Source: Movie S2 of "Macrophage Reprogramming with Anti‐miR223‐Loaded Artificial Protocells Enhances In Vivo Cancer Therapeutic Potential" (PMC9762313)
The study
The authors make artificial protocells, cell-like microcapsules bounded by a cross-linked protein–polymer membrane, and test in zebrafish whether they can carry an inhibitor of the microRNA miR223 to neutrophils and macrophages, and what this does to those cells and to melanoma.

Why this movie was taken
It belongs to the pilot tests of protocells without anti-miR223 cargo, injected into the bloodstream of 2-day-old larvae. It is a single-view confocal time-lapse of an intersegmental vessel, 0.5 h after injection. Green is the FITC label on the protocells, which are about 2 µm wide. Vessel walls and blood cells have no stated marker here. Small coloured circles and any coloured lines are overlays from automatic spot detection and tracking; track colours were assigned at random to each protocell. The printed clock runs from 0.000 to 5.562 s. No scale bar is visible in the frames supplied, and the exact fish line is not stated for this movie.

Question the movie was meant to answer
How do injected protocells behave inside a small vessel, and what can tracking individual ones show about their motion, if any?

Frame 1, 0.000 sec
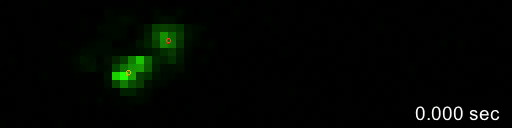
An intersegmental vessel is a narrow endothelial tube running between the somites, linking the main axial vessels to the dorsal vessel of the trunk. In 2-day-old zebrafish generally, the heartbeat drives pulsatile plasma flow through these vessels, and red cells pass nearly in single file. A protocell about 2 µm wide is smaller than a red cell and has no motor, so it should move mainly with the plasma, slowing near the wall or where cells crowd it. It could also stick to endothelium or be captured by a phagocyte. Tracking individual protocells over a few seconds, spanning several heartbeats, tests which of these happens: steady transit, pulsed or back-and-forth motion, or arrest.

Half an hour after injection, FITC-labelled protocells are still present in the imaged vessel region. Detection marks two, lying close together, with the rest of the field almost empty. The brighter one is elongated with two intense spots, which could be two touching protocells or one that moved during the scan; the coarse pixels cannot separate these. The dimmer one probably carries less label or lies off the focal plane. Because endothelium and blood cells are unlabelled, wall contact cannot be judged, and a single frame cannot tell drifting protocells from stuck ones.

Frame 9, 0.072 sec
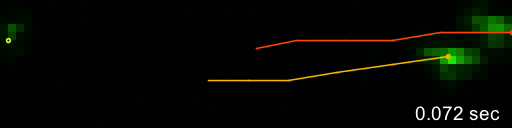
Blood flow is carrying the protocells along the vessel, so these two are neither stuck to endothelium nor held by a phagocyte. Both travel the same way on nearly parallel paths, covering roughly nine times their own apparent width in 72 ms. A third protocell is now coming into view upstream.

The flow is also speeding up: the brighter protocell goes about 1.7 times as far in the second half of the interval as in the first, and its neighbour accelerates with it. A shared acceleration points to the plasma driving both, probably the rising phase of a heartbeat, though a local change in vessel calibre could do the same. Slowing and repetition would support the pulse.

Their sideways wander is slight, as expected in a narrow lumen. The brighter protocell's two spots do not persist, which favours distortion by motion during scanning, though a tumbling pair remains possible. Without a vessel marker, the flow cannot be assigned as arterial or venous.

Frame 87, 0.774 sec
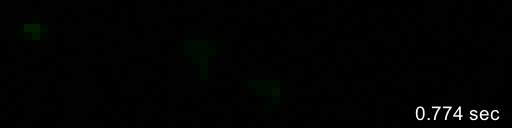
The bloodstream has swept the first protocells downstream and brought others through, and none of these protocells is held in place: no bright position persists, and the segment is almost empty at 0.648 sec. The flow slowed after its initial surge. Around 0.3 sec, protocell trails still run the same way, but the longest advances in even steps about half the size of the earlier ones, as on the falling phase of a heartbeat. Two protocells travelling lower in the vessel go more slowly still, perhaps on slower streamlines, although they are also further upstream.

A second rise then follows. A dim, broad signal, probably one or more protocells off the focal plane, creeps at about 2% of the segment per 18 ms near 0.40 sec. It quickens from about 0.43 sec and holds roughly 7–9% per 18 ms as it leaves near 0.6 sec. This is weaker than the opening surge, but it is the repetition that a pulse predicts.

The three signals now are dim and untracked, yet each can be followed downstream at about 4–6% of the segment per 18 ms, so flow is again in a slower phase. They probably lie off the focal plane or carry little FITC. Bleaching is unlikely, since flow keeps replacing the protocells.

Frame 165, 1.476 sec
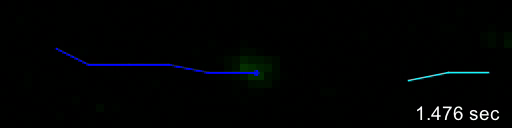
Blood flow is again surging in bursts, which strengthens the earlier heartbeat interpretation. One protocell creeps into the segment around 0.90 sec; by 1.008 sec what appears to be the same tracked protocell is leaving it, its steps at least five times longer. Another moves slowly before 1.368 sec, lengthens its steps, and has left most of its path behind by the current moment.

A fixed change in vessel calibre now explains this less well. The newest tracked protocell crosses nearly the same stretch about twice as fast as the one just before it, although it follows a slightly different line. The two accelerations lie roughly 0.45–0.5 sec apart, close to the heartbeat period generally seen at this age; the heart itself is not recorded.

No track reverses and no protocell settles, so between surges they slow but continue downstream. That is what passive carriage by pulsatile plasma predicts, with no sign yet of adhesion or capture.

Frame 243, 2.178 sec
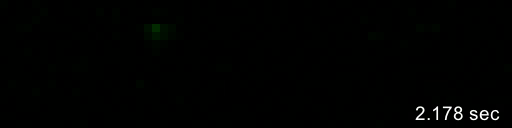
The vessel has gone through another slow–fast–slow cycle of flow, at about the time a heartbeat would predict. Near 1.71 sec, four or so protocells are together in the upstream part, each advancing only about 30% as fast as the protocell tracked at 1.476 sec. The brightest of them then lengthens its 18 ms step from about 5% of the segment near 1.75 sec to 14% by 1.836 sec and over 20% by 1.872 sec. This surge is therefore at least as strong as the last. It begins about 0.45 sec after the previous one began, further favouring a cardiac pulse.

A protocell entering behind goes at less than half that peak pace, but it lies upstream on another streamline; a later one keeps a steady 11–14% per 18 ms from 1.944 to 2.052 sec. Flow then slows: the single dim protocell now in view covers only about 3–4% per 18 ms, yet still moves downstream.

Several protocells follow a similar shallow dip and rise, probably tracing a gentle bend in the lumen. Supply is uneven: the segment is almost empty at 1.584 sec, before that group arrives, perhaps because blood cells space the protocells out or simply by chance. No protocell lodges or reverses.

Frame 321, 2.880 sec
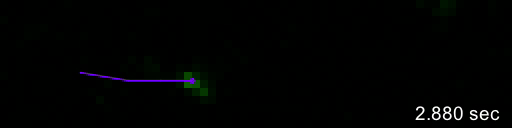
Blood flow goes through a modest pulse and then a much stronger one, which is already past its peak as the present protocell crosses. The dim protocell left from the slow phase quickens from about 4% to 17% of the segment per 18 ms between 2.20 and 2.28 sec, so the beat expected near 2.3 sec does arrive. Dim signals then slow to about 4–5% per 18 ms by 2.5–2.65 sec.

A new surge begins near 2.70 sec, again 0.45–0.5 sec after the last began. A protocell entering at 2.736 sec covers about 20%, 34% and then 42% of the segment in successive 18 ms steps and leaves at 2.790 sec. The broad faint patch at 2.772 sec is probably this same protocell, blurred by its speed or by passing out of focus, rather than a labelled cell, because it lies between the protocell's positions before and after. By 2.880 sec the tracked protocell now in view covers only about 13% per 18 ms. It crosses a stretch that the earlier one covered more than twice as fast on a similar line, so falling flow explains this better than a fixed narrowing.

The present protocell is stretched obliquely, as a moving particle scanned line by line would be, so this is probably distortion rather than a pair. No protocell arrests.

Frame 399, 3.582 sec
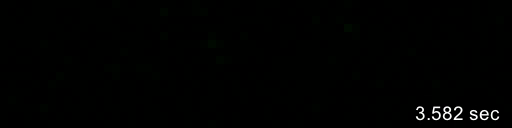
Plasma flow through this vessel dies away almost to a standstill, the longest and deepest slow phase so far. The last well-tracked protocell first covers the remaining 60% or so of the segment in about 90 ms, leaving only the end of its trail at 2.988 sec. Dim protocells behind it then quicken: the fastest goes from about 11% to 30% of the segment per 18 ms between 3.03 and 3.09 sec, so one more rise occurs.

This rise is cut short. From about 3.11 sec the remaining faint signals advance only about 5% per 18 ms, and by 3.28 sec they hardly move. Several stay near the same places along the vessel until about 3.55 sec, so the lumen is not empty; it holds dim, probably defocused protocells in almost still plasma. They drifted in with the flow and stopped together, so independent adhesion is a poor explanation.

A heartbeat is expected within this pause, so ordinary diastole does not account for it. In other zebrafish trunks, red cells squeezing through the finest vessels transiently block them and raise their resistance [PMC5747476]. Such a plug elsewhere in this vessel, or a dropped heartbeat, could stall the flow, but neither red cells nor the heart is visible here.

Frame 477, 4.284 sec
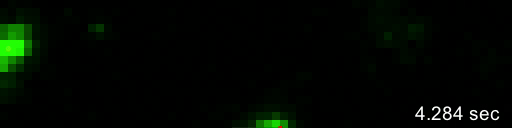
Flow in the vessel stays almost stopped until about 4.03 sec, then restarts abruptly, so the gap was mainly a stall rather than a lapse in supply. Faint defocused protocells advance together by less than a tenth of the segment between about 3.55 and 3.75 sec, perhaps a weakened heartbeat, and then barely move for another quarter of a second. A damped pulse would fit raised resistance in this vessel better than a stopped heart, though the evidence is faint.

At 4.05–4.07 sec those signals are swept on and a new protocell enters. It covers about 14% of the segment in 18 ms and then, if the match is right, nearly half in the next. The straight trail running out downstream belongs to another fast protocell just behind. A broad, faint, granular patch several times as wide as a protocell passes between 4.10 and 4.21 sec; it could be a weakly fluorescent blood cell or a strongly defocused signal. A cell released from a plug would fit the sudden restart, but that is a guess.

The burst is brief. A bright protocell at the field's margin slows from about 12% of the segment per 18 ms to 3% by 4.176 sec, quickens slightly near 4.25 sec, and is almost still by 4.284 sec. Another bright protocell has just entered upstream as the flow stalls again.

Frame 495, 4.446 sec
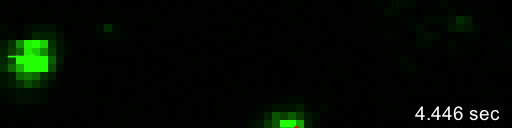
Plasma flow has again almost stalled and is just restarting, this time with bright protocells in view to show it. From 4.284 to 4.392 sec the upstream protocell and the one at the field's margin move by only about 1% of the segment, while a dim one downstream creeps forward. All then advance together by 4.446 sec. Even so, the upstream protocell covers less than its own apparent width in the whole interval, against about nine widths in 72 ms at the start.

Separated protocells restarting together points to renewed driving pressure, probably the next heartbeat, rather than several adhesions releasing at once. This stall lasts about 0.15 sec, far shorter than the one before 4.03 sec, so it could be the trough of a single pulse. The restart comes about 0.4 sec after the previous one, close to the earlier rhythm. Protocells therefore do not always keep moving between surges; they can stop with the plasma and leave again with it.

The upstream signal stays oblique while almost still, so motion during scanning cannot explain its shape. Its lower part then shifts forward beneath the upper, perhaps as a touching pair tumbles in shear, though it had been partly cut off by the field edge.

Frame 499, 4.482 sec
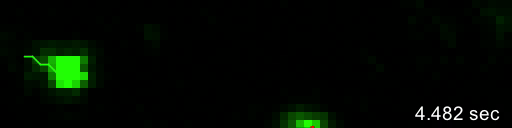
Flow in the vessel keeps picking up after the near-stall, as the rising phase of a heartbeat would predict. The upstream protocell now covers about its own apparent width in 36 ms, more than it managed in the previous 162 ms, and its second step is slightly longer than its first. This is still only about a quarter of the opening pace, so the surge is probably at an early stage.

The lumen also shows a speed difference across its width: two dim protocells keep pace with the upstream one or slightly exceed it, while the protocell at the field's margin moves only about half as fast. Because all share the same pulse, slower plasma near the wall is the likely reason, although the wall is unlabelled.

The upstream protocell's upper lobe fades and its signal becomes compact while drifting sideways. A tumbling pair would do this, but so could a focus change; the drift may also follow the lumen's bend.

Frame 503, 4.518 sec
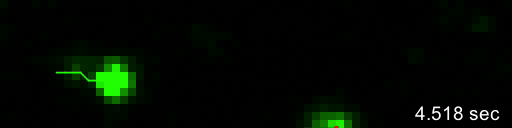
Flow in the vessel is still accelerating, so the protocells remain on the rising limb of the pulse. The upstream protocell covers about 1.4 of its own apparent widths in these 36 ms, against about one in the previous 36 ms, and its second step is again the longer. Its pace is still only about a third of that at the start of the movie.

The protocell at the field's margin speeds up too but still travels about half as far, while a dim one further into the lumen keeps slightly ahead of the upstream one. Because this ratio roughly holds as the flow rises, a lasting speed profile across the lumen, slowest near the unseen wall, explains it better than a protocell breaking free of adhesion.

The upstream protocell stays compact as its sideways drift eases. A faint signal behind it lags, so it is probably a separate, dim or defocused protocell rather than a tumbling partner, though a pair coming apart is possible.

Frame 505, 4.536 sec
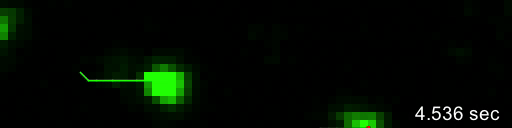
Plasma flow is still on the rising limb of the pulse, and its acceleration is steepening. The upstream protocell covers about 10% of the segment in 18 ms, more than its own apparent width and roughly 2.3 times its average pace over the previous 36 ms. That brings it to about two-thirds of the opening pace, so the pressure wave has probably not yet peaked.

The protocell at the field's margin accelerates as well but travels only a little over half as far, while a dim signal deeper in the lumen appears to move slightly further than the upstream one. The lateral speed difference therefore persists as the flow rises, supporting slow plasma near the unseen wall over adhesion.

The faint signal behind the upstream protocell drops slightly further back, which again favours a separate protocell over an attached partner. Another protocell is entering upstream, so supply has resumed, but its speed cannot yet be read.

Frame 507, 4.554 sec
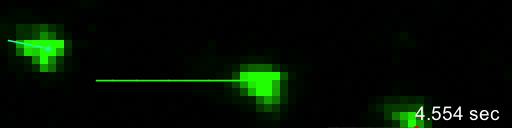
Plasma flow surges more strongly, so this heartbeat-like pulse has now probably brought the vessel back to its opening speed. The upstream protocell travels about 2.2 of its own apparent widths in 18 ms, nearly 1.8 times its previous step and close to the opening average. Because its step is still lengthening, the peak may lie ahead.

The protocell at the field's margin also accelerates but goes only about half as far, so the speed difference across the lumen persists. Slow plasma near the unseen wall remains the likely cause.

The next protocell is now inside the segment, drifting sideways toward the path of the one ahead, which also drifted after entering. This repetition favours a bend in the lumen or a shared streamline over tumbling as the cause of that drift. Its first link is short, but the field edge cut it off at 4.536 sec, so its true speed is probably underestimated.

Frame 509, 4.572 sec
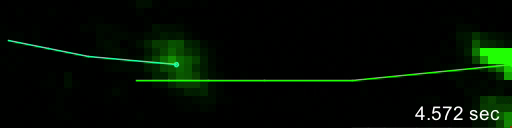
The heartbeat-like surge is still building and now clearly exceeds the opening speed, so the peak did lie ahead. The leading, brighter protocell covers about six of its own apparent widths in 18 ms, about 2.5 times its previous step, and is already leaving the segment. The protocell behind it also lengthens its stride about twofold within the interval, so shared plasma acceleration explains this better than a tracking error on one particle.

The follower still travels only about half as far as the leader, and the protocell at the field's margin roughly a third. A slower streamline probably accounts for the margin protocell; for the follower, its position further upstream is as likely a reason. The follower has also become dim and smeared; it may be off the focal plane, though fast motion during scanning would contribute.

The follower dips where the leader's path lies lower, and the leader rises toward the downstream end, repeating the dip and rise of earlier protocells. This further supports a gentle bend in the lumen.

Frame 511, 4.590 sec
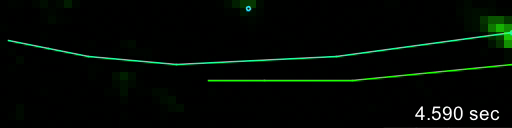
The pulse of plasma is still at high speed and has now swept the follower out to the downstream end of the segment. This protocell goes more than twice its previous pace, covering about two-thirds of the segment in 18 ms, roughly four times the opening average. Across the stretch it shares with the leader, it goes faster than the leader did moments earlier, so rising flow explains this better than a fixed narrowing.

Its last two steps are nearly equal, so acceleration may be easing near the peak, though the field edge could shorten the final one.

The follower's lag at 4.572 sec therefore need not mean a lastingly slower streamline. Its signal brightens again, favouring a brief focus change, although a linking error is possible at this speed.

Its path rises alongside the leader's, again suggesting a bend. Only dim signals remain behind, including one newly detected protocell whose speed is unknown.

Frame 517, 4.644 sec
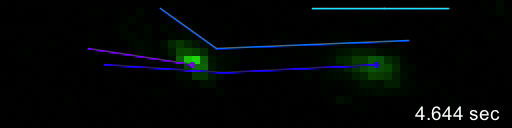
The pulse is still near its peak, with probably only slight easing, and plasma keeps bringing new protocells through. A bright protocell in the upstream part at 4.626 sec covers about half the segment by 4.644 sec, roughly 80% of the fastest pace just before, and a second follows on almost the same dip-and-rise path.

In what is probably the same instant, the second protocell's latest link is only about two-thirds as long as the leader's, although it lies further upstream. Several earlier tracks also quickened downstream, so narrowing of the lumen may add to the heartbeat, which qualifies my preference for timing alone.

A protocell at the field's margin takes three nearly even steps, each under half the leader's latest one, again consistent with slow plasma near the unseen wall. Another track cuts obliquely, then jumps over three times as far; this could be a linking error. No protocell arrests.

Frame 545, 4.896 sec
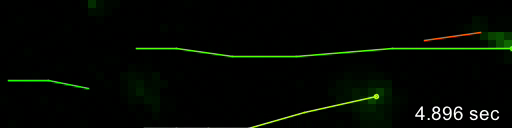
The vessel passes from the tail of one surge, through a slower phase, into a new surge, which again fits a heartbeat driving the plasma. After the previous leaders exit, flow drops quickly, and protocells crossing between 4.716 and 4.860 sec advance in short steps, about a quarter to a third of the leader's at 4.644 sec. The slowest, near the field's margin, still covers about 7–8% of the segment per 18 ms near 4.83 sec, so this trough lacks the near-stall seen before 4.446 sec. Troughs therefore differ in depth from beat to beat.

Two protocells on separate streamlines then speed up together, each going more than twice as far in the last 36 ms as in the 36 ms before. The upper one crosses the downstream stretch roughly twice as fast as the protocell just ahead of it on nearly the same path, so timing outweighs any narrowing.

This rise begins near 4.85 sec, about 0.4 sec after the last began near 4.44 sec, close to the rhythm of most earlier pulses. No protocell arrests.

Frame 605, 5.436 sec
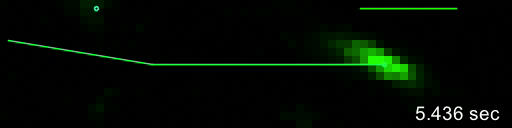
The new surge crests, the vessel passes through a slower phase, and another surge follows that drives plasma at least as fast as the 4.590 sec peak. A protocell crosses about two-thirds of the segment in 18 ms near 4.92 sec, the crest. By 4.97–4.99 sec steps are less than half of that, and after a brief quickening near 5.0 sec flow settles at about 15–20% of the segment per 18 ms between 5.08 and 5.22 sec. One protocell crosses most of the segment along the field's margin in 90 ms at this pace, and another further into the lumen matches it, so the margin is not always slow.

Dim protocells show the trough: near 5.27–5.31 sec they cover only about 9–17% per 18 ms, far from a stall. They then speed up, and one near the margin covers about 37% in 18 ms by 5.400 sec. By 5.436 sec a bright protocell has crossed almost three-quarters of the segment in two steps, the second 1.6 times the first. With so few links a tracking error remains possible, but the protocell's oblique smear fits fast motion during scanning.

This surge begins about 0.45 sec after the last began, so the rhythm holds. No protocell arrests.

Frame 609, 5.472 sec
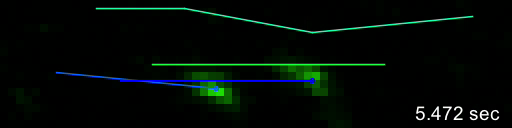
Flow stays near the crest of this surge but has probably stopped building, as plasma clears the bright protocell by 5.454 sec and brings in two more. Taking links as equal in time, the newcomers cover roughly 30–40% of the segment in one link, against about 45% in the cleared protocell's last. Their oblique smears tilt the same way but are shorter, as slower motion during scanning would produce, although they are also dimmer.

Another protocell, near the field's margin, takes three lengthening steps, about 17, 25 and 31% of the segment. It quickens first while drifting into the lumen, probably onto faster streamlines, but keeps quickening as it drifts back. Position along the vessel may therefore matter: of the newcomers, in probably the same instant, the one ahead moves about 1.2 times as far, so their gap widens. A slight narrowing may thus add to the pulse, though different streamlines or single-link errors could explain it. No protocell arrests.

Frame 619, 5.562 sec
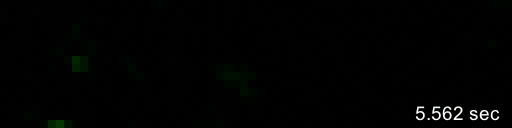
The pulse passes its crest and probably begins to fall as the movie ends. By 5.490 sec plasma has carried the follower another 39% or so of the segment, against 31% in its previous link, while the leader has exited after a link at least as long as its last. Flow was therefore still very fast, and faster steps lying further downstream again leave room for a slight narrowing.

The next tracked protocell covers only about 22% in its single link, although it lies upstream on another streamline. Between 5.544 and 5.562 sec, two dim, untracked signals, one at the field's margin, each appear to advance about 10%. Their agreement suggests shared slowing, but the matches are uncertain and the field edge may shorten one. A fainter downstream patch is too near noise to follow.

No protocell arrests or clearly reverses. Over these seconds, tracking supports passive, pulsatile transit; it cannot exclude adhesion or uptake elsewhere or later.

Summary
Heart-driven plasma probably carries the protocells, which have no motor, through this intersegmental vessel. All clear motion runs the same way. After the opening surge, flow alternates between slow and fast, with rises beginning near 0.43, 0.88, 1.32, 1.77, 2.21 and 2.70 sec, about 0.45 sec apart. Other zebrafish at 52 hours have beats clustering around 0.48 sec apart [PMC2664803], so this rhythm fits a heartbeat, though the heart was not recorded.

Another rise near 3.03–3.09 sec is cut short. From about 3.2 to 4.03 sec dim protocells almost stop together, apart from one weak shared advance near 3.55–3.75 sec. Flow restarts abruptly at about 4.05 sec, nearly stalls again from 4.28 to 4.43 sec, then surges until one protocell covers about two-thirds of the segment in 18 ms by 4.590 sec, roughly four times the opening pace. Further strong surges begin near 4.85 and 5.31 sec, the last with weak signs of slowing at the end. Many paths dip and rise alike, suggesting a gentle bend. No protocell is seen to lodge.

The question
The movie answers clearly that protocells pass through this vessel with the flow, in one direction and at a changing speed. Frames from 4.284 to 4.590 sec show this best: separate protocells slow, restart and accelerate together, as shared plasma flow predicts and independent adhesion does not. Tracking shows direction, relative speed, path shape and timing, but it misses the dim protocells that reveal several slow phases. At the same instant, protocells further downstream tend to move about 1.3 times faster, so narrowing or the vessel's angle probably adds to the pulse.

It answers only partly how protocells interact with the vessel. Walls and blood cells are unlabelled, so contact cannot be judged, and a few seconds in one plane cannot exclude adhesion or uptake elsewhere or later. Without a scale bar, absolute speed is uncertain; the longest links may be errors.

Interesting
1. Flow nearly stops for about 0.8 sec, longer than one beat, and restarts suddenly, roughly where the earlier rhythm would place a beat. Red cells transiently block the finest trunk vessels in other zebrafish [PMC5747476], so a passing plug is plausible; a broad faint patch crosses just after the restart and could be a blood cell. Dropped heartbeats are the alternative. Confidence is high for the stall, low for its cause. Record the heart, labelled red cells and a neighbouring intersegmental vessel simultaneously: a plug should spare the neighbour.

2. Surges after the stall are stronger: peaks reach about two-thirds of the segment per 18 ms, against about a fifth in most pulses before 2.7 sec, although the surge near 2.8 sec was already faster. Fewer red cells in the vessel might lower its resistance. Confidence is moderate for the change, low for its cause. Count labelled red cells in the vessel and compare with protocell speed.

3. During the 4.446–4.572 sec rise, the protocell at the field's margin travels about a third to 60% as far as the upstream one, perhaps in slower plasma near the wall, where contact with endothelium or phagocytes would be likelier. Another at that margin keeps pace with an inner protocell near 5.17 sec, so the field's margin need not be the wall. Confidence is moderate for the difference, low for wall proximity. Test with an endothelial reporter such as kdrl:mCherry and fast volumetric imaging.

